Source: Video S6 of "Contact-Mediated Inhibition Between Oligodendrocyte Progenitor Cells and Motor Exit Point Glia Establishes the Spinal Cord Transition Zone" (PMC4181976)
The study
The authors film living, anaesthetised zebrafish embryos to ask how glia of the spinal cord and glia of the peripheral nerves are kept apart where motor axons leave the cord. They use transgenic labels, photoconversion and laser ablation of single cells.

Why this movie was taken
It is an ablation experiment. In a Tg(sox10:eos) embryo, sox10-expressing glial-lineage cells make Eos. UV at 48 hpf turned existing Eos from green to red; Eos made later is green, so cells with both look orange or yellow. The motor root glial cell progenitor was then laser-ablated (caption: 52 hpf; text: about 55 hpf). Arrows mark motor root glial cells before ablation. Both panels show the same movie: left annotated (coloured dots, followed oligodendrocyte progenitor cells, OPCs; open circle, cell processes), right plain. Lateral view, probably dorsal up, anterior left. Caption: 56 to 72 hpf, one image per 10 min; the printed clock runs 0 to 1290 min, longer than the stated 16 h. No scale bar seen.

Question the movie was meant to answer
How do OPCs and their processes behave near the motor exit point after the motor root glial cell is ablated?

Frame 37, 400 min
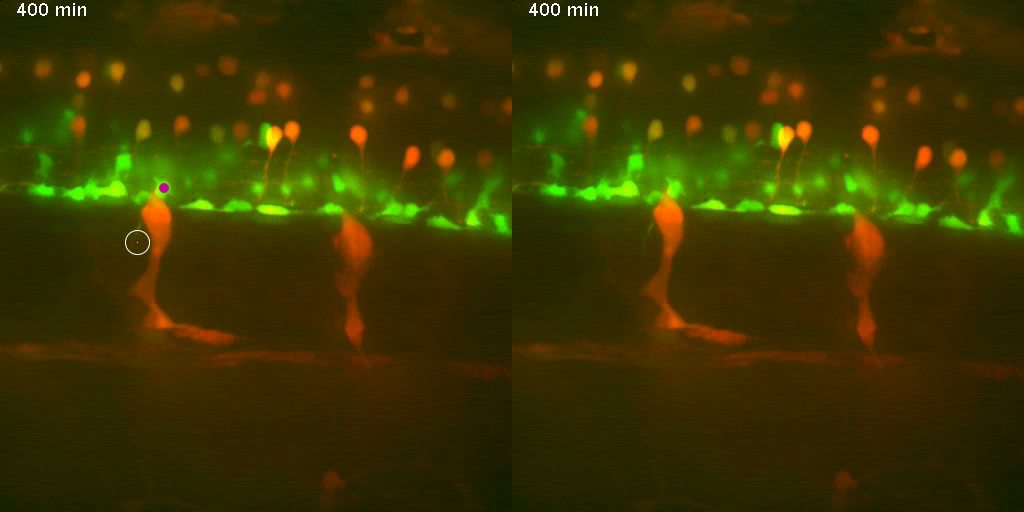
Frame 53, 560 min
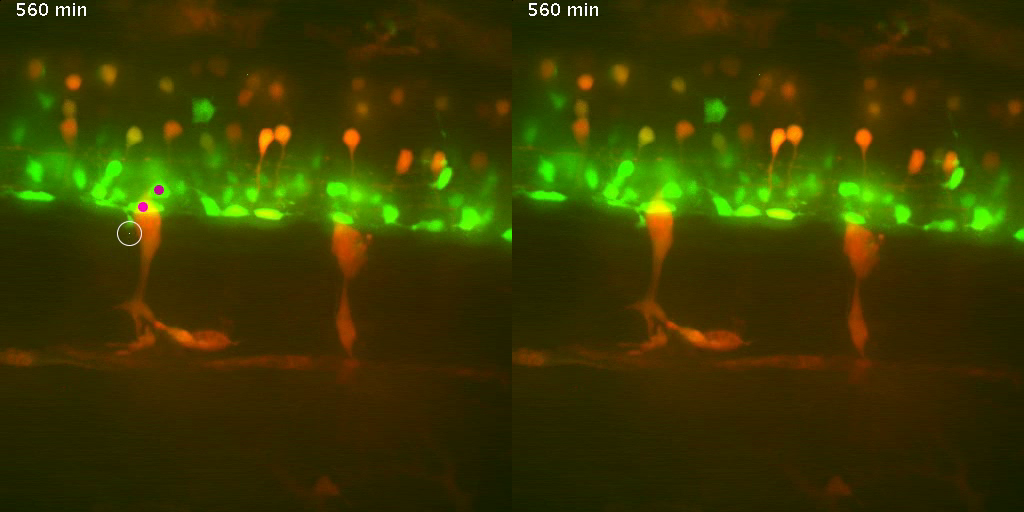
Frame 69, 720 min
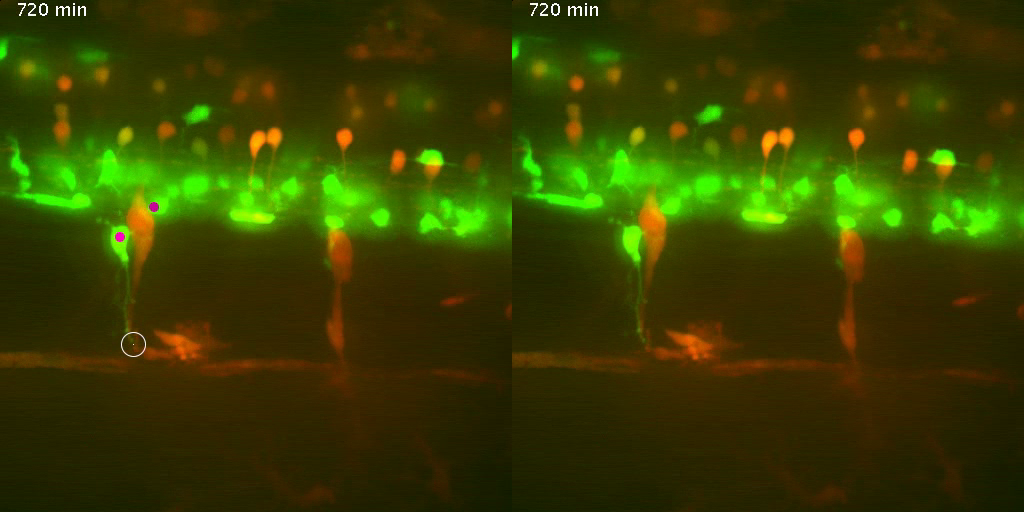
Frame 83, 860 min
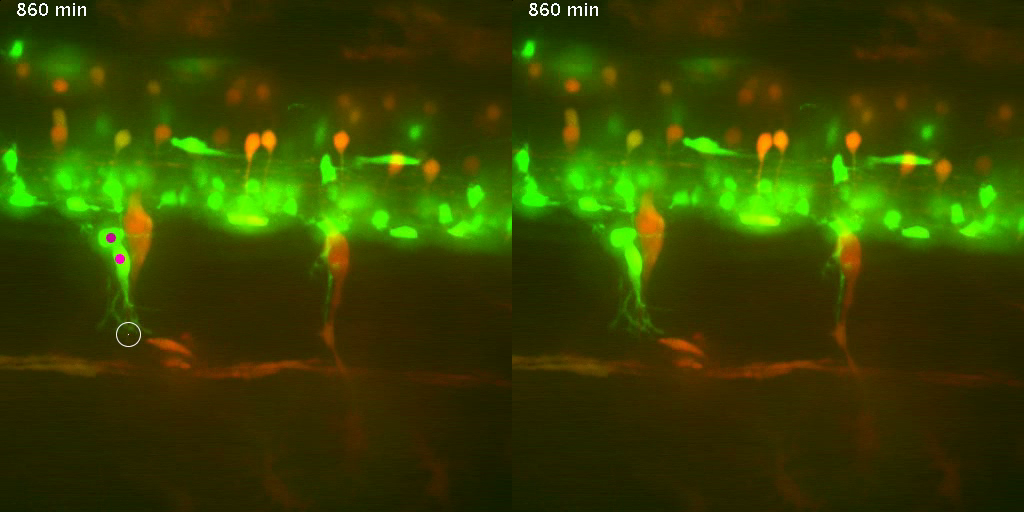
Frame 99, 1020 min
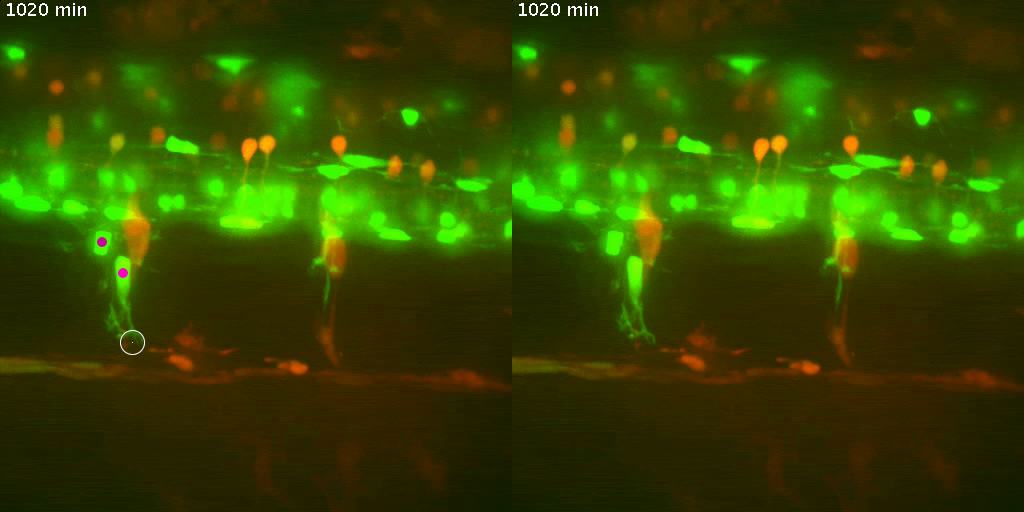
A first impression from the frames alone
The root that lets OPC bodies out is also the one whose distal crest-derived cells leave. Seen: the old-Eos cells at the anterior root's foot branch and spread along the nerve from about 240-560 min. The foot separates from the stalk at about 610-640 min, and the stalk below the ganglion tapers away by about 720 min. The first OPC extends down the root and moves its body out at 610-640 min. At the posterior root, an old-Eos distal body persists to the end and only an OPC process descends. Inference: loss of the root glial cell may be necessary but not sufficient, with distal Schwann-lineage cells acting as a second brake. Alternatively, the arriving OPC displaces those cells, or both follow from local laser damage. The notes record each event but do not link them to the difference between roots. This rests on two roots only.

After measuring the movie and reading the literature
Distal glia leave both roots, not just one
After a gatekeeper glial cell is ablated, older glia farther down the nerve do move off the root that spinal cord glia invade, but the neighbouring root also sheds some of its own without being invaded, so two roots give little reason to call these cells a second gate.

The test the idea needs, ablating the motor root glial cell with and without the distal crest-derived cells, cannot be run on this film. It has two ablated roots in one embryo; an oligodendrocyte progenitor (OPC) body leaves at one of them.

The anterior event is real. The old-Eos foot spreads along the nerve after the ablation gap, thins, and parts from the stalk at about frames 58-60. Its on-root area falls from 1886 px at frame 49 to 485 at frame 61, when the body is out. Thinning leads body exit by 50-100 min, yet the first OPC process is out at frames 37-42 with the foot attached.

The contrast between roots is weaker than stated. Old-Eos cells leave 2 of 2 roots; the posterior one sheds elongated cells at frames 42-46 and 65-69, though a small dim body remains. From the arrival of its green process at frame 69, the posterior root lies below the anterior exit-time level in 24-30 of 58 frames at scaled cut-offs, with no body exit. Three measurements go the other way: it was fuller than the anterior root at frame 61, fuller when its process arrived, and above the reference again at about frames 98-111. Fading of old Eos also adds to the late fall. The dose test weakens a brake; it does not exclude one.

Shedding does not need ablation: one unablated root in Video S3 loses an old-Eos cell with its motor root glial cell in place. Figures S3 and S4 put crest-derived cells on the sensory bundle beside the motor axons, a less obvious place for a motor-root brake.

The paper covers most of this. It says crest-cell ablation never gave ectopic OPCs and that contact with crest-derived sensory glia in this video did not cause retraction. Its plot shows variable outcomes among ablated nerves, about 62% with OPCs by eye, so two differing neighbours are expected. It does not score distal occupancy against exit. Its crest ablation kept motor root glia, so the double condition stays open.

Seen: the departures, their times, one body exit. Untested: cause, completeness of the posterior ablation, and identity of the posterior green streak, which may be an OPC process or replaced root glia. My reading (inference, about 65%) is that shedding and exit are separate events and outcome varies between nerves; a second brake is about 8-10% likely.

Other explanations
1. Posterior MEP glial cell incompletely killed or replaced. For: the green streak from frame 69 becomes a stable root-hugging sheet like the S3 MEP process; about 15% of ablated nerves have motor root glia in Fig. 8C. Against: no clear lobe right after the gap, by eye only. About 25-30%; compatible with the best reading.
2. Timing: the posterior process first shows at frame 69 versus 37-57 and a body may exit after filming. Against: about 570 min without exit. About 25%; compatible.
3. Distal crest-derived cells as a second brake. For: anterior order, and posterior occupancy higher at the matching time. Against: the dose test from frame 82 on, and the paper's crest ablation (which kept MEP glia, so it does not test the double condition). About 10%.
4. The OPC displaces the foot. Against: the foot spreads from frame 21 and thins from about frame 50, before the long process. It may speed later clearance. About 5%.
5. Laser damage causes both. For: ruffling at both roots at frame 21; no mock-ablated root to compare. Against: one unablated root sheds too. About 15% as contributor.
6. Focus or display artefact. Against: cells can be followed as they part, and the stalk stays visible. About 5% for the separation; fading does inflate the late decline.

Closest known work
Nearest: PMC4181976 (source, opened): same film; argues against a crest-cell requirement. Left as new: only the per-root comparison of distal occupancy with OPC body exit, in 2 roots, which does not support a link.
PMC6190867 (2018 review, passages opened): OPCs exit in erbb3b mutants and after MEP ablation, never when regions around MEP glia are ablated; relates that Krox20 inactivation in mouse (no Schwann or boundary cap cells) lets oligodendrocytes onto roots (Coulpier 2010, not opened). No distal-occupancy comparison.
PMC10562931 (2023 review, passages opened): repeats restriction by MEP glia; no second distal brake in those passages.
PMC7886336 (2021, passages opened): foxd3 mutants lack peripheral MEP glia and have ectopic OPCs; different manipulation.
PMC2837368 (identified from the 2018 review's reference list, presumed to be Kucenas 2009): tried, not in the open collection.

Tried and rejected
Residual green beside the ganglia as a test of complete ablation: swamped by cord glare after frame 21. Wide-box distal area: includes cells lying along the lateral nerve, and by that measure the anterior root at frame 61 (about 1600 px) is fuller than the posterior, so it cannot define occupancy. The narrow box still catches passing cells (anterior frames 95, 115). My first draft's statement that the posterior root simply stays below the exit-time level was too strong: it does so in 24-30 of 58 frames at scaled cut-offs. Repeated frames: none flagged; large jumps only at frames 9 and 21. No statistics with two roots.

